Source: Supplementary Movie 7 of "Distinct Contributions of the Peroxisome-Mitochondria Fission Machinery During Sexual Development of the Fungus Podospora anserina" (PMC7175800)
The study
The authors delete the genes DNM1 (a dynamin-related protein) or FIS1 (a membrane receptor for it), whose counterparts in other organisms act in the division of peroxisomes and mitochondria. They then examine both organelles in vegetative hyphae and during sexual development.

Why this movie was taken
It is part of the live imaging of peroxisomes in mutant vegetative hyphae. It shows a growing hypha of the Δdnm1 deletion strain. FOX2-GFP (green) is a peroxisomal fatty-acid β-oxidation enzyme tagged at its own gene, so green marks peroxisomes. Top panel: FOX2-GFP alone. Bottom panel: the same field, FOX2-GFP merged with bright field. Live hyphae were imaged by confocal microscopy at 27°C in colonies grown for 24 h on M2 agarose. In leading hyphae of this fungus, the apical region is followed by a region where large spherical vacuoles accumulate. The printed clock is min:sec and runs from 0 to 09:59 over 203 frames, about 3 s apart if evenly spaced. Scale bar 5 µm.

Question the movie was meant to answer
In a growing hypha lacking DNM1, what shapes do peroxisomes take, how do they change and move over time, and how are they distributed along the hypha?

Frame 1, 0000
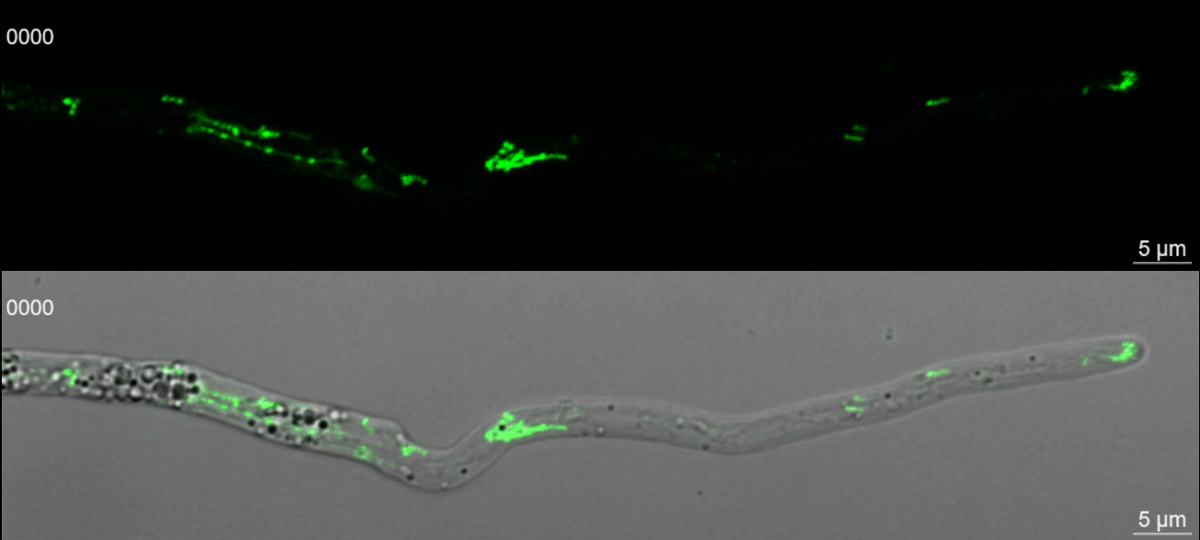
A hypha grows by adding wall and membrane at its tip, while the cytoplasm behind supplies material and organelles. Its peroxisomes, marked here by the β-oxidation enzyme FOX2-GFP, must multiply and spread to populate the new cell length. In other organisms a peroxisome elongates, constricts, and is cut by a dynamin-related protein recruited through receptors such as FIS1; rice blast fungus lacking either protein has fewer peroxisomes, and more tubular ones in its spores and appressoria [PMC4996533]. In other filamentous fungi, microtubule motors then distribute peroxisomes, often by hitchhiking on early endosomes [PMC5176036]. Without DNM1 the cutting step should fail, so the movie asks what form the unsevered organelles take and whether they can still be moved and shared out.

Already the peroxisomes are few, elongated and unevenly spread. A small cluster sits in the apical dome, with only a few short rods behind it. Then comes more than 20 µm of cytoplasm with only faint puncta, ending at a dense, branched-looking mass about 7 µm long, which could be one tangled organelle or several bundled together. Further back, where spherical bodies crowd the hypha, peroxisomes form long threads running along its axis. These bodies are described as vacuoles, but later work on this fungus found that they take up a neutral-lipid dye and not vacuolar dyes, so they are probably lipid droplets [PMC12427119]. Some threads are beaded, as expected if constriction proceeds without scission, though closely spaced separate peroxisomes could look the same. One still frame cannot show growth or transport.

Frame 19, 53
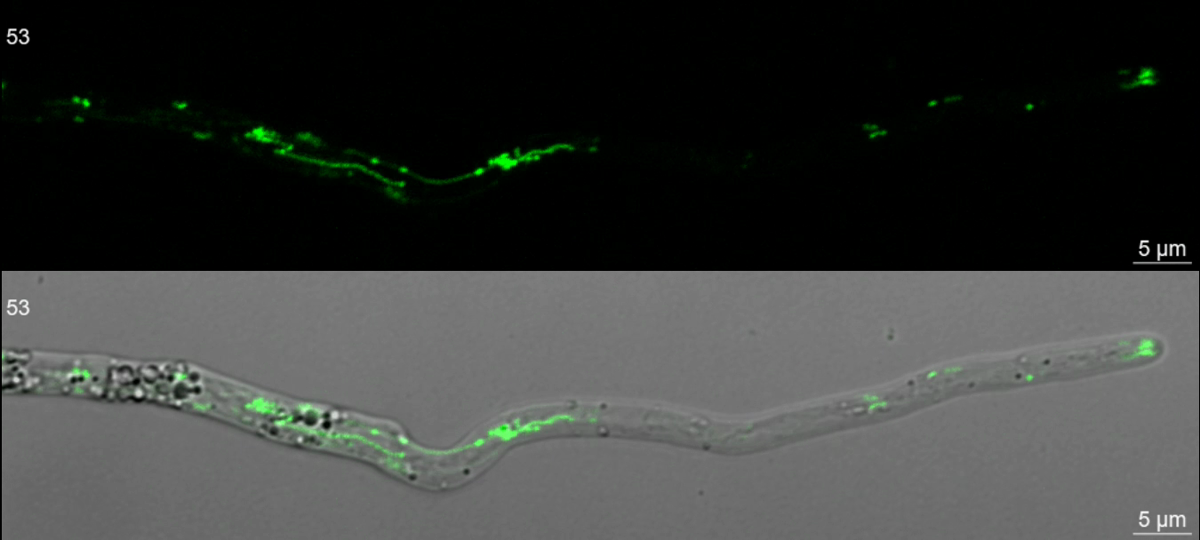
Peroxisomes that probably cannot be severed are still being pulled along the hypha, and the pull draws them into threads. Within 6 s the dense mass behind the empty stretch sends a tubule rearward about 6 µm, at roughly 1 µm/s, while its forward projection shortens by a few µm. The tubule draws back, shoots out again and by 17 s spans the bend to meet the threads behind. This first bridge parts at 20 s, leaving about 4 µm clear by 23 s, and re-forms at 26 s; it then shows no lasting gap up to 53 s, at first smooth and later beaded. Such speed and reversals suggest motors on microtubules pulling on the ends of these organelles, though no motors are labelled. The quick parting and rejoining leaves it unresolved whether the line is one organelle or overlapping ones.

The tip grew about 1.5 µm, and the apical cluster kept pace. A small peroxisome behind it probably made a rearward run of about 7–8 µm between 11 and 17 s, then crept forward. Despite this mobility, the long stretch ahead of the mass remains nearly empty: movement alone has not evened out the distribution.

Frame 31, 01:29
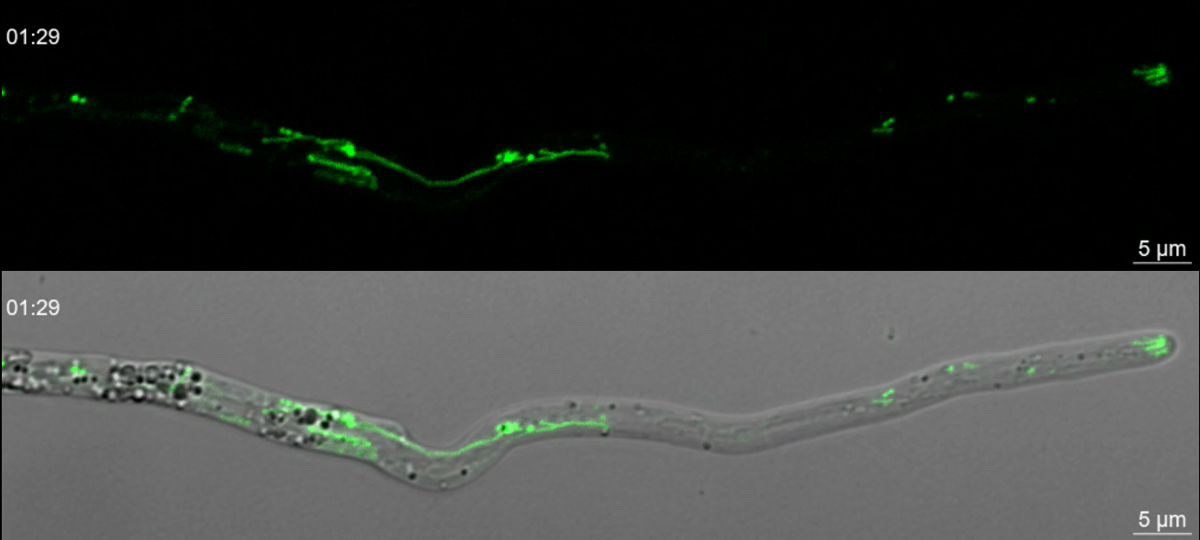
The thread across the bend switches between a smooth tubule and a string of beads within seconds, which suggests that membrane and contents redistribute along one continuous organelle. Beads appear on the line at about 00:59 and shift rearward, roughly 0.3 µm/s if the same bead is followed, with a faint strand between them. By 01:14 the line is even, at 01:20 beads return for one frame, and by 01:23 it is smooth again, then brightens; a bright body forms at its rear end while the mass ahead of the bend thins. The beading is therefore at least partly reversible, which favours constrictions in an uncut tubule over a row of separate peroxisomes, though separate peroxisomes could still have travelled along a shared track.

The neighbouring thread, about 11 µm long at 01:23, becomes a thick bundle of about 6 µm within 6 s, through recoil, folding or partial loss from focus.

The tip advances about 1 µm. At 01:02 a beaded rod 3–4 µm long lies behind the apical cluster, and by 01:05 it is gone or drawn back into the cluster's rear extension, so elongated peroxisomes also occur at the apex. The cluster, later parallel rods, keeps pace, and the small peroxisomes behind creep forward by 1–1.5 µm, leaving the empty stretch unfilled.

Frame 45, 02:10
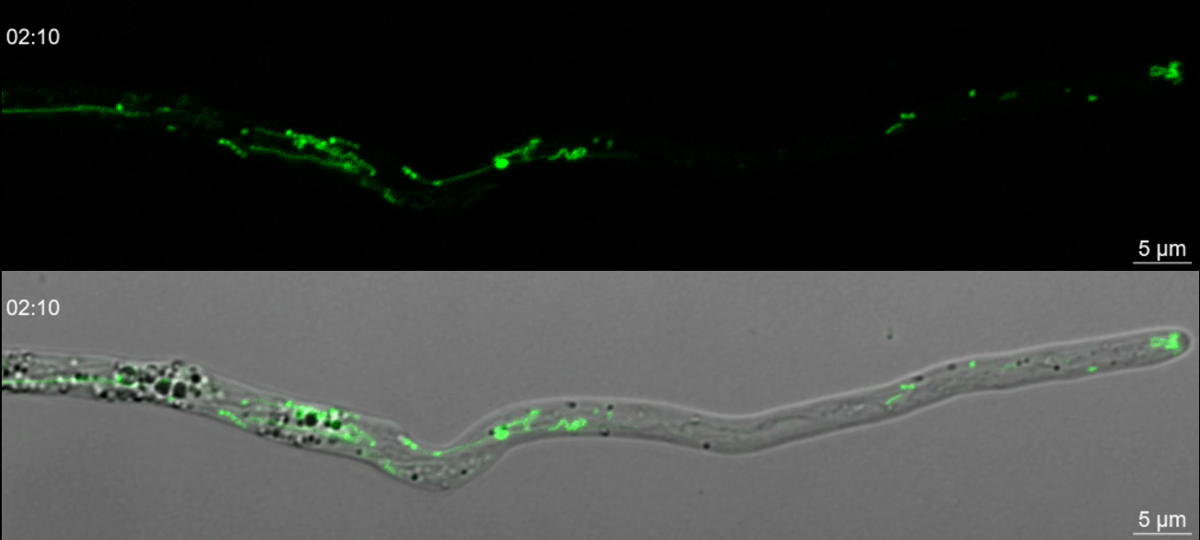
The thread across the bend separates from the peroxisomes behind it, so lacking DNM1 does not guarantee a lasting link. First it beads again: by 01:43 two swollen bodies are joined by a faint strand, which is a smooth, brighter tubule by 01:49. This further reversal fits lumen and membrane flowing within one constricted organelle. Around 02:01–02:04 its rear end becomes a short beaded stub, and by 02:10 a gap of 2–3 µm lies behind it. Tension may have snapped it, or an overlapping neighbour slid away; a strand too thin or out of focus is also possible.

Ahead of the bend, a detached segment buckles into a loop and coil, as a flexible tubule would when pulling eases. In the region crowded with probable lipid droplets, another thread enters and extends forward, covering 4–5 µm in 3 s near 02:00 (about 1.5 µm/s) before slowing, probably motor-driven.

The tip gains about 1 µm with its cluster. Two close subapical peroxisomes overlap by 01:53 and part from 01:58, one ending about 3 µm ahead of the other, so their contact did not hold. The empty stretch remains unfilled.

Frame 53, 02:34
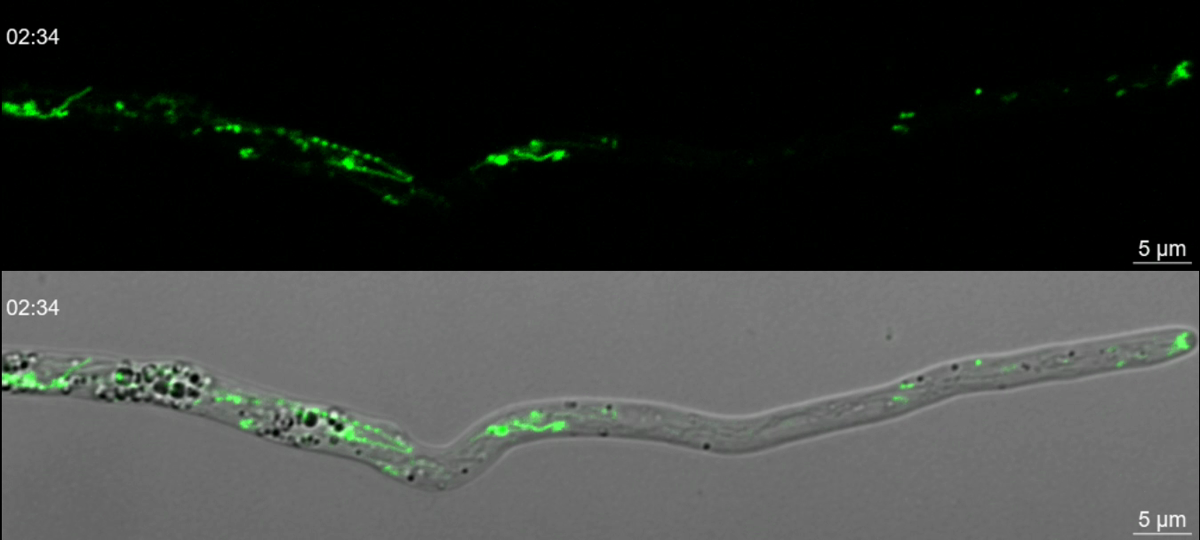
Peroxisome tubules still shoot out and withdraw without DNM1, so contacts across the bend form and vanish within seconds. The broken-off thread retracts forward, about 4 µm from 02:13 to 02:19, while the coil ahead straightens. At the same time a thin tubule runs from the coil into the empty stretch, reaching about 8 µm by 02:16, and is withdrawn by 02:25; this fits a transient forward pull that is not held. A tubule from behind the bend then advances nearly 6 µm in 3 s, faster than earlier runs and probably motor-driven. By 02:25 it appears to reach the mass, but by 02:31 it has withdrawn, leaving a 3–4 µm gap. Touching or overlap therefore need not mean fusion, which makes sliding apart more plausible for the earlier separation.

Behind the bend, a short row of four or five beads collapses into a compact cluster, reopens, and collapses again. This suggests that the beads are tethered, probably as constrictions of one organelle. By 02:34 a longer thread is evenly beaded, while the rearmost one has shortened into a clump with a curved branch.

The tip gains roughly 0.8 µm, its cluster following, and one subapical peroxisome probably jumps 2 µm forward. The stretch between is probed but remains nearly empty.

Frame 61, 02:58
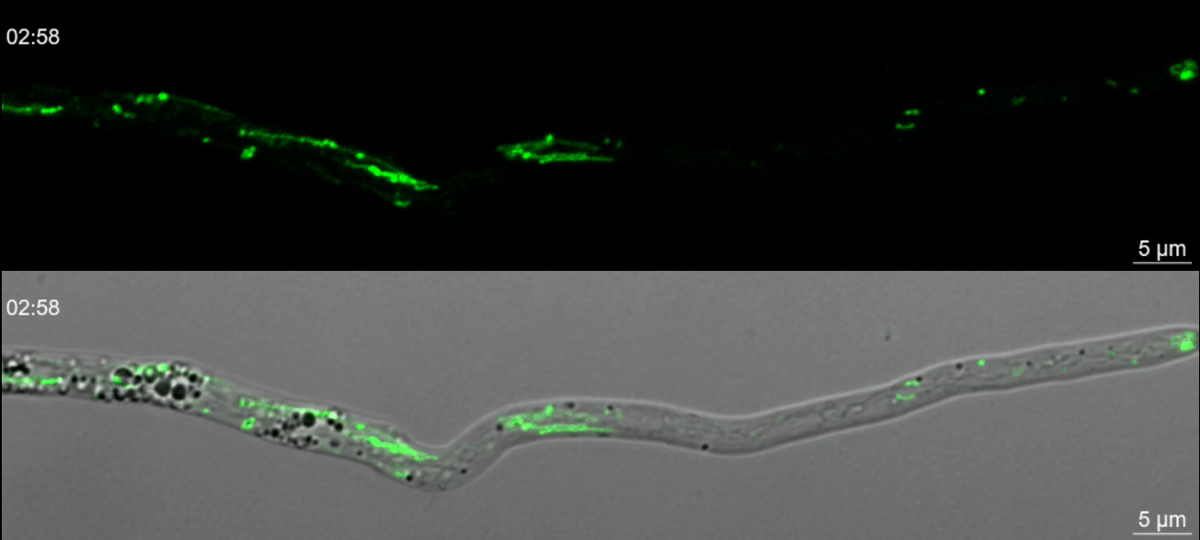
The beaded, unsevered peroxisomes can still be hauled as whole trains. The rearmost clump unfolds by 02:43 into a row of about four beads with a thin, faint tubule running ahead. From 02:43 to 02:55 the lead bead moves forward about 7 µm, first at 0.7–0.8 µm/s and then slower, and it has nearly stalled by 02:58. The thin tubule leading swollen beads suggests a pull at the front end, probably by motors, with bulky parts dragged behind. Between 02:43 and 02:46 the train separates from the straight thread it left behind, which could be breakage or two neighbours sliding apart.

Behind the bend, a tubule reaches forward about 4 µm by 02:43, then withdraws about 2 µm without meeting the mass ahead. Its neighbours open into a loop, then draw into a tight parallel bundle. The mass extends parallel tubules forward, withdraws them and extends them again, only at the margin of the empty stretch. Net spreading is therefore slight, and the apical cluster stays in the dome.

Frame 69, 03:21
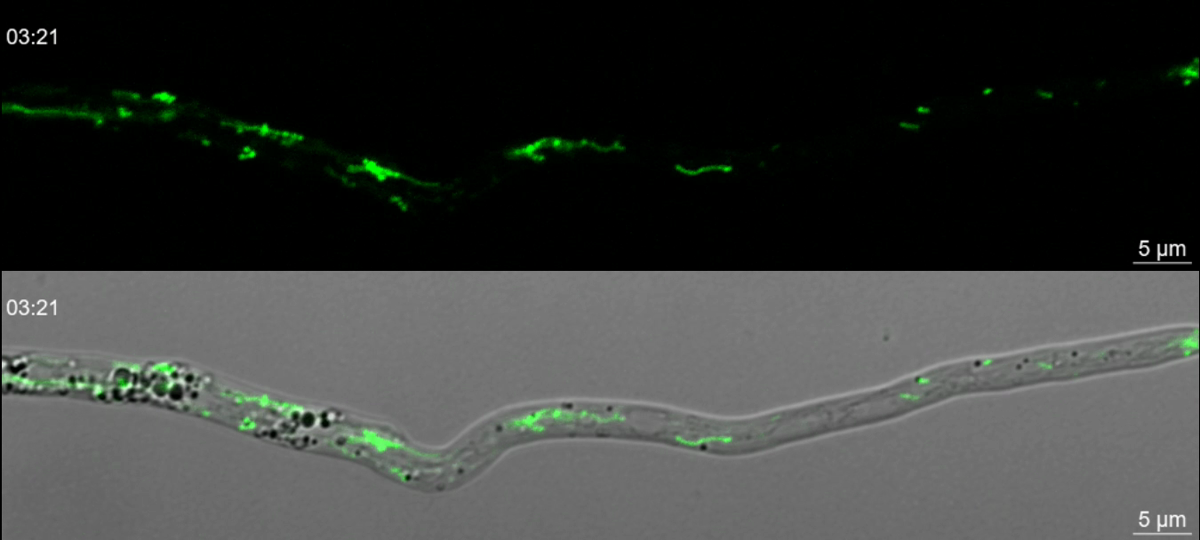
The dense mass finally exports an elongated peroxisome into the empty stretch, so hauling can still seed new cytoplasm without DNM1. By 03:00 a tubule has shot about 3 µm forward from the mass. By 03:06 a segment about 6 µm long lies free, with a gap of about 4 µm behind it and its front some 7 µm further on (about 1.2 µm/s). Motors probably pulled its leading end. Tension may have broken a longer tubule, or a separate peroxisome may have slid out of the bundle. The segment then stalls, wavy and about 1 µm shorter, as if the pull had slackened.

The remaining mass opens into a loop, sends a tubule about 4 µm rearward across the bend by 03:12, and has withdrawn it by 03:18. Behind the bend, peroxisomes gather into a bright clump that then extends a thin forward tubule, while the rearmost thread lengthens again.

One subapical peroxisome advances about 2 µm. The tip now reaches the edge of view, so its growth can no longer be measured.

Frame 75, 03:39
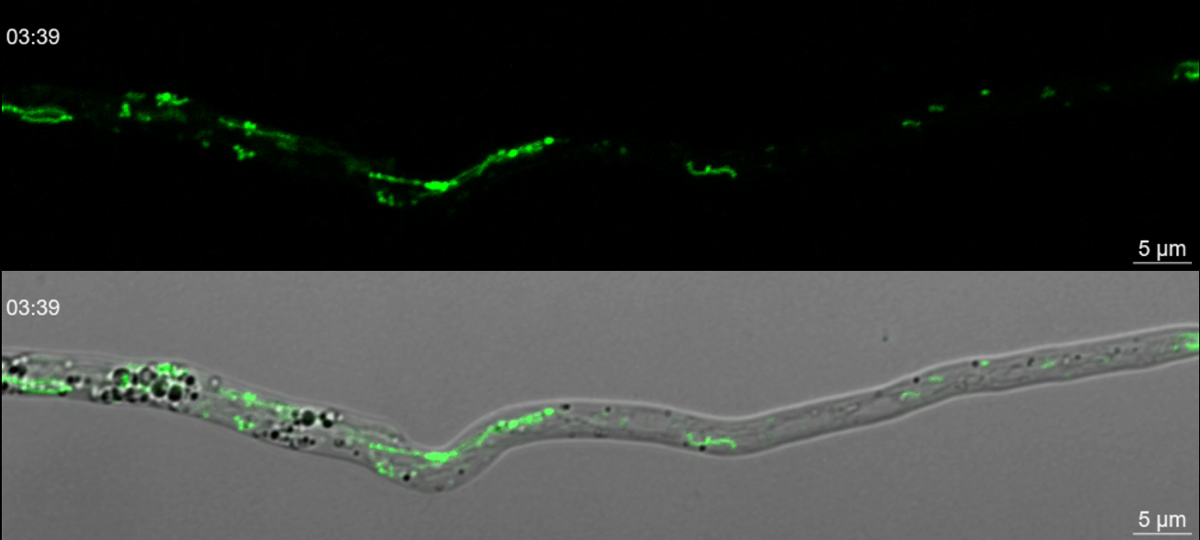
The bulk of an elongated peroxisome can move along its own tubule, or be hauled with it, and here it re-establishes the bridge across the bend. Between 03:24 and 03:39 the bright clump behind the bend travels about 5 µm forward at a steady 0.35 µm/s. The thin tubule ahead of it is taken up while its front end stays nearly in place, and a thin tail draws out behind. This fits lumen and membrane flowing forward within one tubule, or a coiled part dragged by motors.

Meanwhile the mass ahead of the bend reverses: it withdraws about 6 µm from the empty stretch, past faint puncta that have been there since the start and are probably small peroxisomes. It sends a tubule rearward by 03:33, which meets the clump by 03:36; the mass is a beaded row by 03:39. Fusion is unproven, given earlier brief contacts.

The exported segment has barely advanced and kinks further, as if slack. Behind, among the probable lipid droplets, the straight thread shortens into a narrow loop.

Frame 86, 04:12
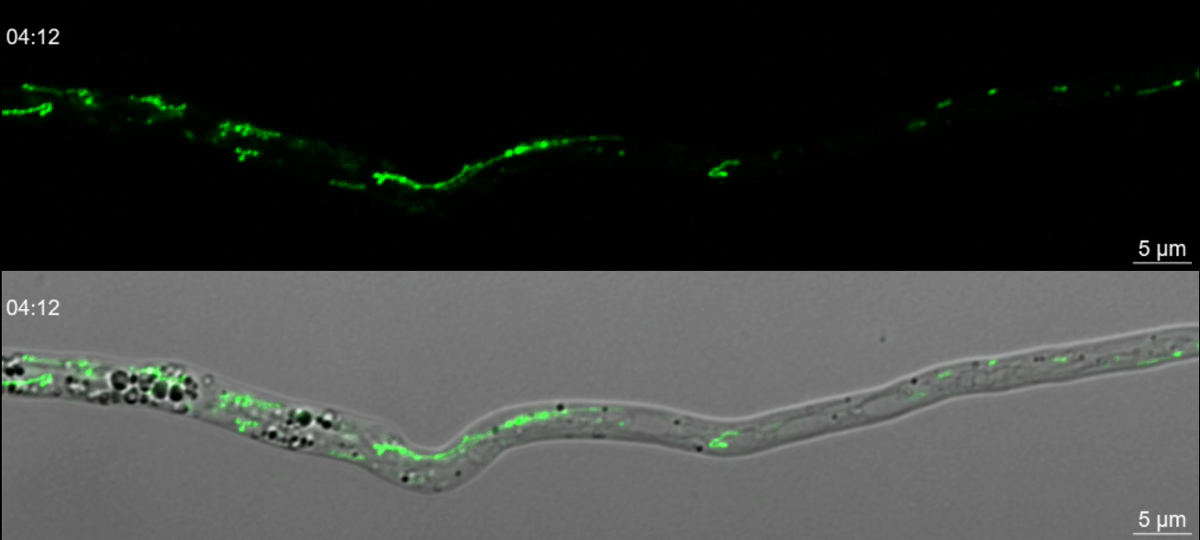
The bulk of the unsevered peroxisome shuttles back along the bridge, which strengthens the idea that its membrane and contents follow whichever end is being pulled. The clump first takes up its rear tail by 03:45 and moves ahead of the bend. Between 03:57 and 04:00 it shoots a thin tubule rearward, roughly 1 µm/s, and by 04:12 the bright bulk has followed, about 6 µm at 0.5 µm/s. Meanwhile the front end extends a tubule into the empty stretch, withdraws and extends again to about 6 µm. The line across the bend is now over 20 µm long without a resolved gap, drawn out from both ends. Opposing motors could do this, though aligned organelles remain possible.

The exported segment curls into a hook, then folds into a hairpin without advancing far: it is flexible, but not being hauled efficiently. Near the tip, the apical cluster is largely out of view and an elongated peroxisome about 4 µm long lies behind it, probably trailing from it or assembled from neighbours. The other subapical peroxisomes creep forward by 1 µm or less.

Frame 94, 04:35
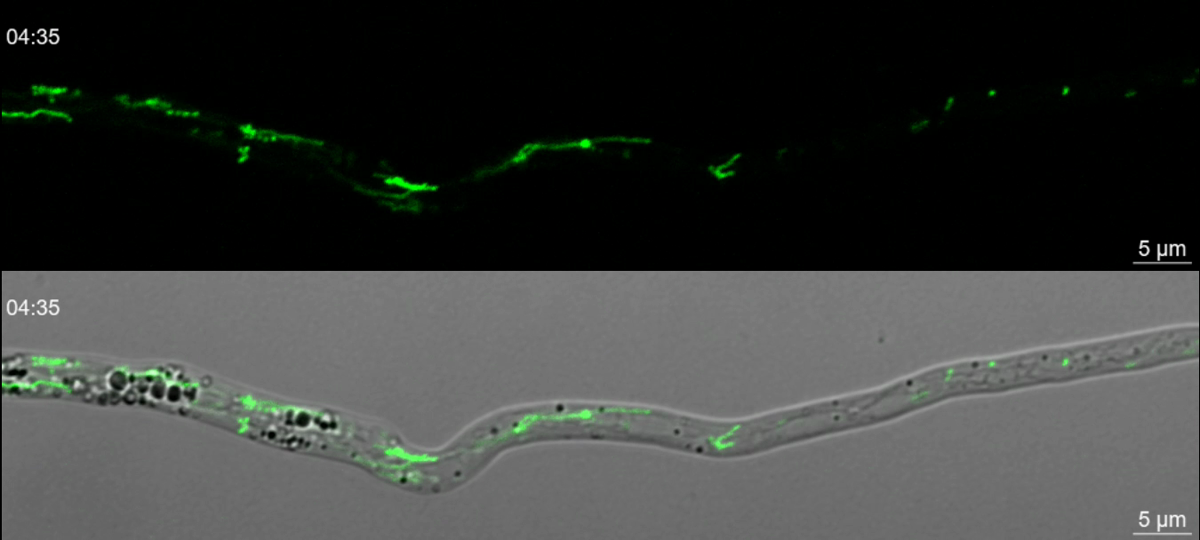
The bridge across the bend comes apart again, so the 20 µm line was at best a temporary link. A gap of about 1 µm appears just ahead of the bend at 04:21 and widens to roughly 3 µm by 04:24. The rear piece keeps its thin forward tubule until 04:27, then draws it into a compact clump by 04:32. That delay argues against elastic recoil alone and fits motors shortening the tubule, or aligned organelles sliding apart. Tension-driven breakage without DNM1 remains possible. By 04:32 a faint strand again spans much of the gap, from the front piece's rear end.

The front piece extends a tubule 3–4 µm between 04:21 and 04:24, reaching the exported segment, then withdraws about 5 µm, another contact without lasting connection. The exported segment opens from a hairpin into a V but stays put.

Behind the bend, a clump draws out a forward tubule about 7 µm long. The elongated peroxisome near the tip moves forward, largely out of view, while the small subapical ones barely advance.

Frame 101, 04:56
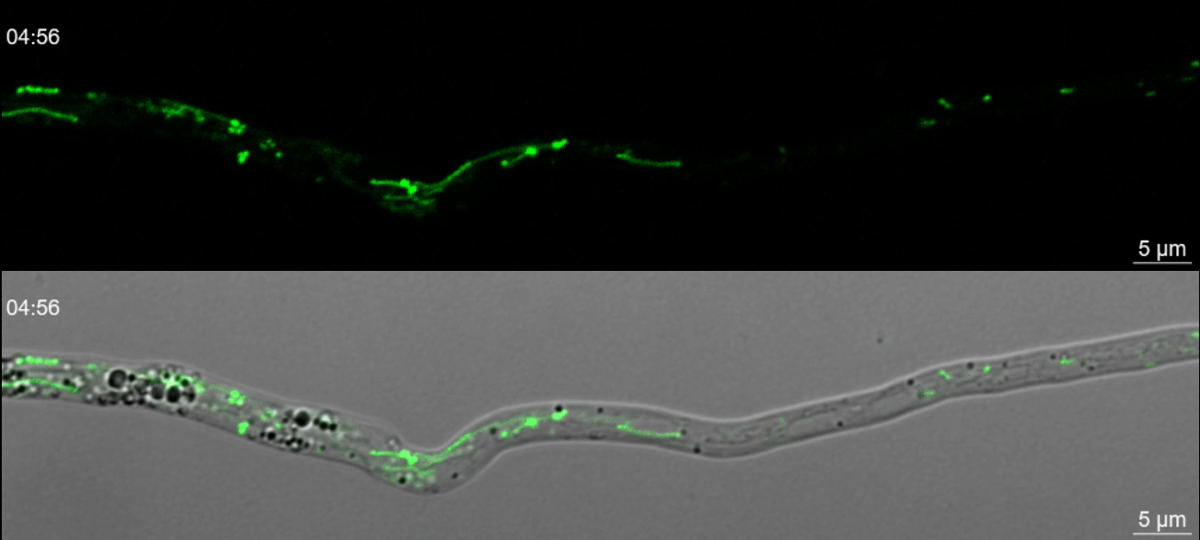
The forward seeding is largely undone: the exported peroxisome is drawn back toward the mass. Between 04:38 and 04:44 it opens from its folded V into a line nearly 6 µm long while its rear end runs backward about 7 µm, slightly over 1 µm/s, with a bent front trailing at 04:41. This fits motors pulling the rear end and straightening a slack tubule. It then stalls 2–4 µm short of the front piece, so the nearly empty stretch grows to about 20 µm, holding only faint puncta that were already there.

The front piece also withdraws its thin forward tubule, about 7 µm overall. Meanwhile the bridge across the bend re-forms: a strand reaches from the clump by 04:44 and is brighter and smooth by 04:50. Whether this is fusion or overlap stays unresolved.

Further back, the 7 µm tubule beads, shortens and withdraws rearward by 04:56, leaving a few puncta, perhaps detached pieces or beads on an unseen strand. The small subapical peroxisomes mostly stay put, though the foremost creeps forward about 1.5 µm.

